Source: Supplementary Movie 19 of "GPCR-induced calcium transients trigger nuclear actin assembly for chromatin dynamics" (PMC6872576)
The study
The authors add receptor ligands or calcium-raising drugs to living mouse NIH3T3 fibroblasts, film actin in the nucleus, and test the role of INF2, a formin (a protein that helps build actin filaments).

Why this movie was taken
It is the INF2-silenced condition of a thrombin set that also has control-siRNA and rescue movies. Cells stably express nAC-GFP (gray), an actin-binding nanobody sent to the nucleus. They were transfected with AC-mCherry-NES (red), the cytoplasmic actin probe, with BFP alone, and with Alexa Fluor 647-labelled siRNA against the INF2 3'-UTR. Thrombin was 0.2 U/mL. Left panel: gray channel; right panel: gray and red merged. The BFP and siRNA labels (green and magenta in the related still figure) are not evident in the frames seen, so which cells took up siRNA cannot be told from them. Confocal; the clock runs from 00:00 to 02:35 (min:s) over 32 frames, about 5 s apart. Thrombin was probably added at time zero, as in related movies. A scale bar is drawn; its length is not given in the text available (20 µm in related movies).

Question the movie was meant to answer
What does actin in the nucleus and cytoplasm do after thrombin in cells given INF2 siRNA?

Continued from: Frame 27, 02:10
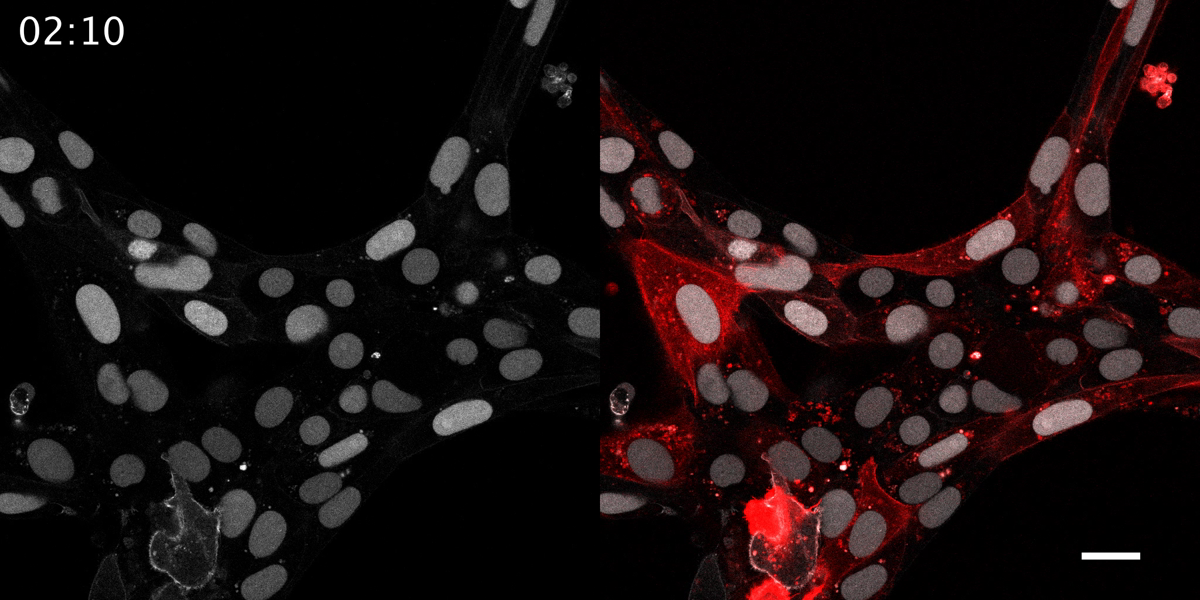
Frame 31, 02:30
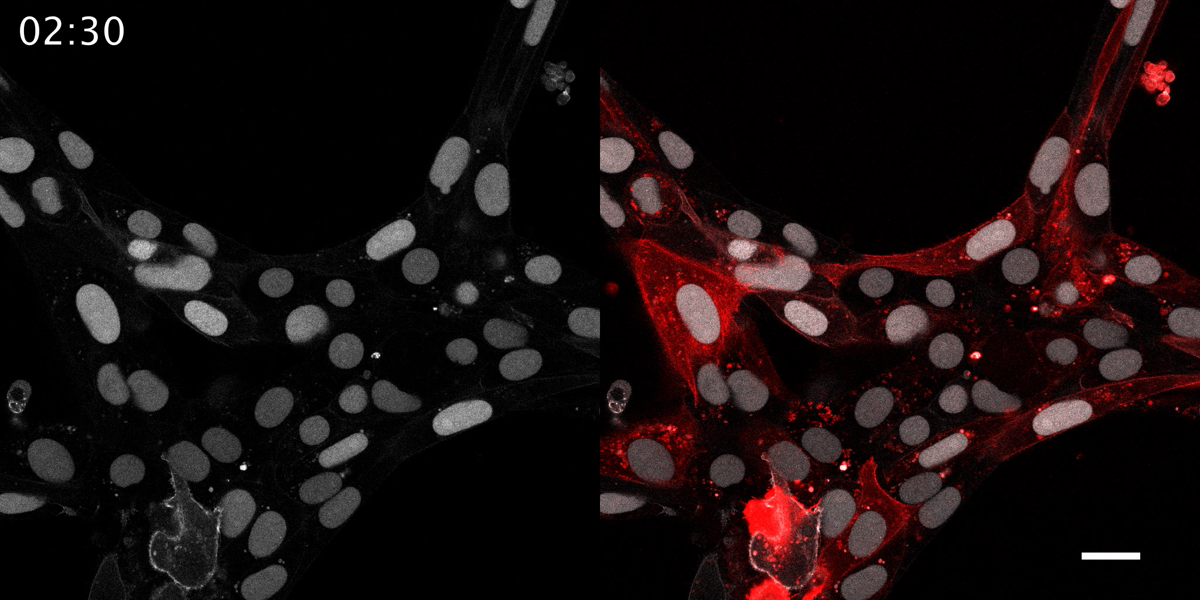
The attached fibroblasts reach 150 s, almost the end of the recording, without a detectable actin burst. nAC-GFP remains smooth in their nuclei, including the one with the polar bulge, and AC-mCherry-NES still forms no perinuclear ring. The existing cables and margins persist without visible contraction. Slightly clearer fine bundles and edges at the base of the stretched process probably reflect a small focus change.

The sustained silence fits a cytoskeleton that keeps its standing actin but lacks the fast, calcium-triggered assembly INF2 would provide. This movie alone does not show that INF2 is the missing step, since calcium was not imaged, but its partner movies support that reading. With control siRNA, thrombin drives a nuclear burst. In the rescue, whose INF2 construct should escape an siRNA aimed at the 3'-UTR, the cell with the strongest AC-mCherry-NES builds a clear nuclear network from about 15 to 20 s and loses it by about 90 s, while most other nuclei in that culture stay quiet. That argues against an off-target effect, although INF2 expression cannot be read cell by cell.

Only the debris clearly moves: the vacuole-like body turns nearly in place, and the blebbed remains shift slightly, consistent with weakening fluid motion.

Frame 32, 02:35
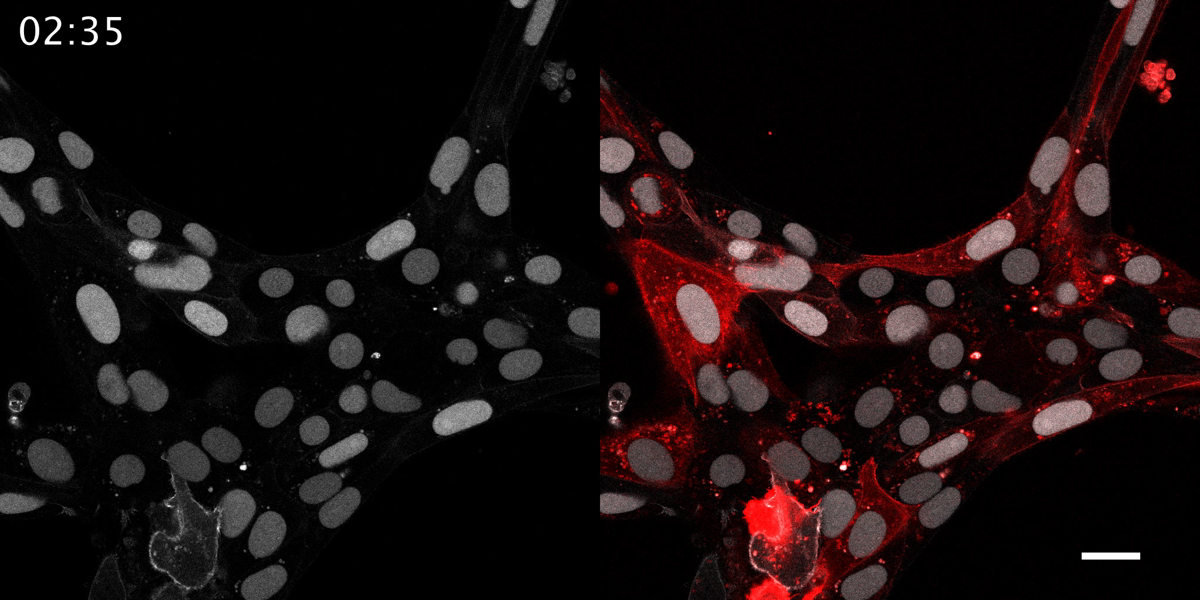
The fibroblasts finish the recording at 155 s with no detectable actin burst. nAC-GFP remains smooth in their nuclei, AC-mCherry-NES forms no perinuclear ring, and the nucleus with the polar bulge keeps its shape. Fine bundles and edge spikes on the curved cell look slightly crisper, but its margin holds, so a small focus change explains this better than new assembly.

Across the movie, standing cortex and cables persist while the rapid transient seen in the control never appears, as expected if INF2 drives that transient but is not needed to keep existing actin in place. The movie contains no independent sign that thrombin was sensed: calcium was not imaged. The lack of contraction does not argue against sensing, because the control culture, which did respond, shows little displacement either in this short time. The control and the rescue make INF2 loss the best explanation, while a weaker stimulus in this dish is not formally excluded.

The blebbed remains and vacuole-like body still turn, so the fluid around them has not fully settled.

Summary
Thrombin normally cleaves receptors that act through Gq and phospholipase C to release ER calcium. Calcium activates INF2, which sits on the ER and, in NIH3T3 cells, also at the inner nuclear membrane (PMC11549082), and INF2 drives a brief burst of actin assembly around and inside the nucleus. In this INF2-siRNA culture, that burst is not detected. From 00:00 to 02:35, nAC-GFP stays smooth in the attached cells' nuclei, without filaments or a bright rim, and AC-mCherry-NES forms no new perinuclear ring. None of the 33 nuclei measured shows a sustained response. In the matched control, nuclear filaments appear from about 00:15, peak at 00:35 to 00:40 in roughly a third of nuclei, and are largely gone by about 01:45; over the same window these nuclei stay quiet.

Actin already assembled persists: cortex, cables and edge spikes remain, and the cells neither contract nor retract visibly. Small differences in bundle sharpness occur in several cells together, so they probably reflect focus. Faint rounded patches in two nuclei are present from the start and are probably nucleoli. The large movements come from detached material: loose bodies leave by 00:10, blebbed cell remains reach the field edge at 00:30 and lie beside the stretched process by 01:15, and a vacuole-like body comes into focus by 01:15 and drifts along the opposite side, all probably carried by fluid.

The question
After thrombin, actin in both compartments stays essentially as it was. Frames 00:00, 00:20, 01:15, 01:50 and 02:35 show the same smooth nuclei and the same cytoplasmic cables and margins, and the intervening frames reveal no transient burst.

The movie answers the descriptive question clearly, within the limits of one focal plane and 5 s sampling. Alone it answers the causal question only partly: calcium was not imaged, siRNA uptake cannot be read cell by cell, and nothing seen proves that thrombin was sensed. The partner movies fill much of that gap. The control shows that thrombin triggers the burst in these cells, with a modest gathering of perinuclear actin, and in the rescue the cell with the strongest AC-mCherry-NES regains a transient nuclear network while most other nuclei stay quiet. INF2 loss is therefore the best explanation; each condition is one representative field, and a weaker stimulus in this dish is not formally excluded.

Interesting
1. One nucleus at the base of the stretched process keeps a small nAC-GFP-filled polar bulge throughout. It could be a nuclear bleb where the lamina is weak, perhaps under tension. The bulge is clear; its cause is a guess. Lamin staining, and laser cutting of the strand, would test this.

2. One attached cell carries nAC-GFP on its cortex and in its cytoplasm while its nucleus looks dark, and its outline hardly changes. A probe meant for the nucleus is therefore reporting cytoplasmic actin there. Failed import, a recent division or a leaky nuclear envelope could explain it; confidence in the distribution is high, in its cause low. A nuclear import reporter, lamin staining and a dye-exclusion test would separate these.

3. One indented nucleus near the strand's edge is surrounded by AC-mCherry-NES puncta. They are already present at 00:00 and vary in visibility, so they are not a thrombin response. Perinuclear endosomes or lysosomes, or probe aggregates, are likely; confidence is moderate that they are not assembled actin. Co-labelling with LysoTracker and phalloidin would distinguish these.

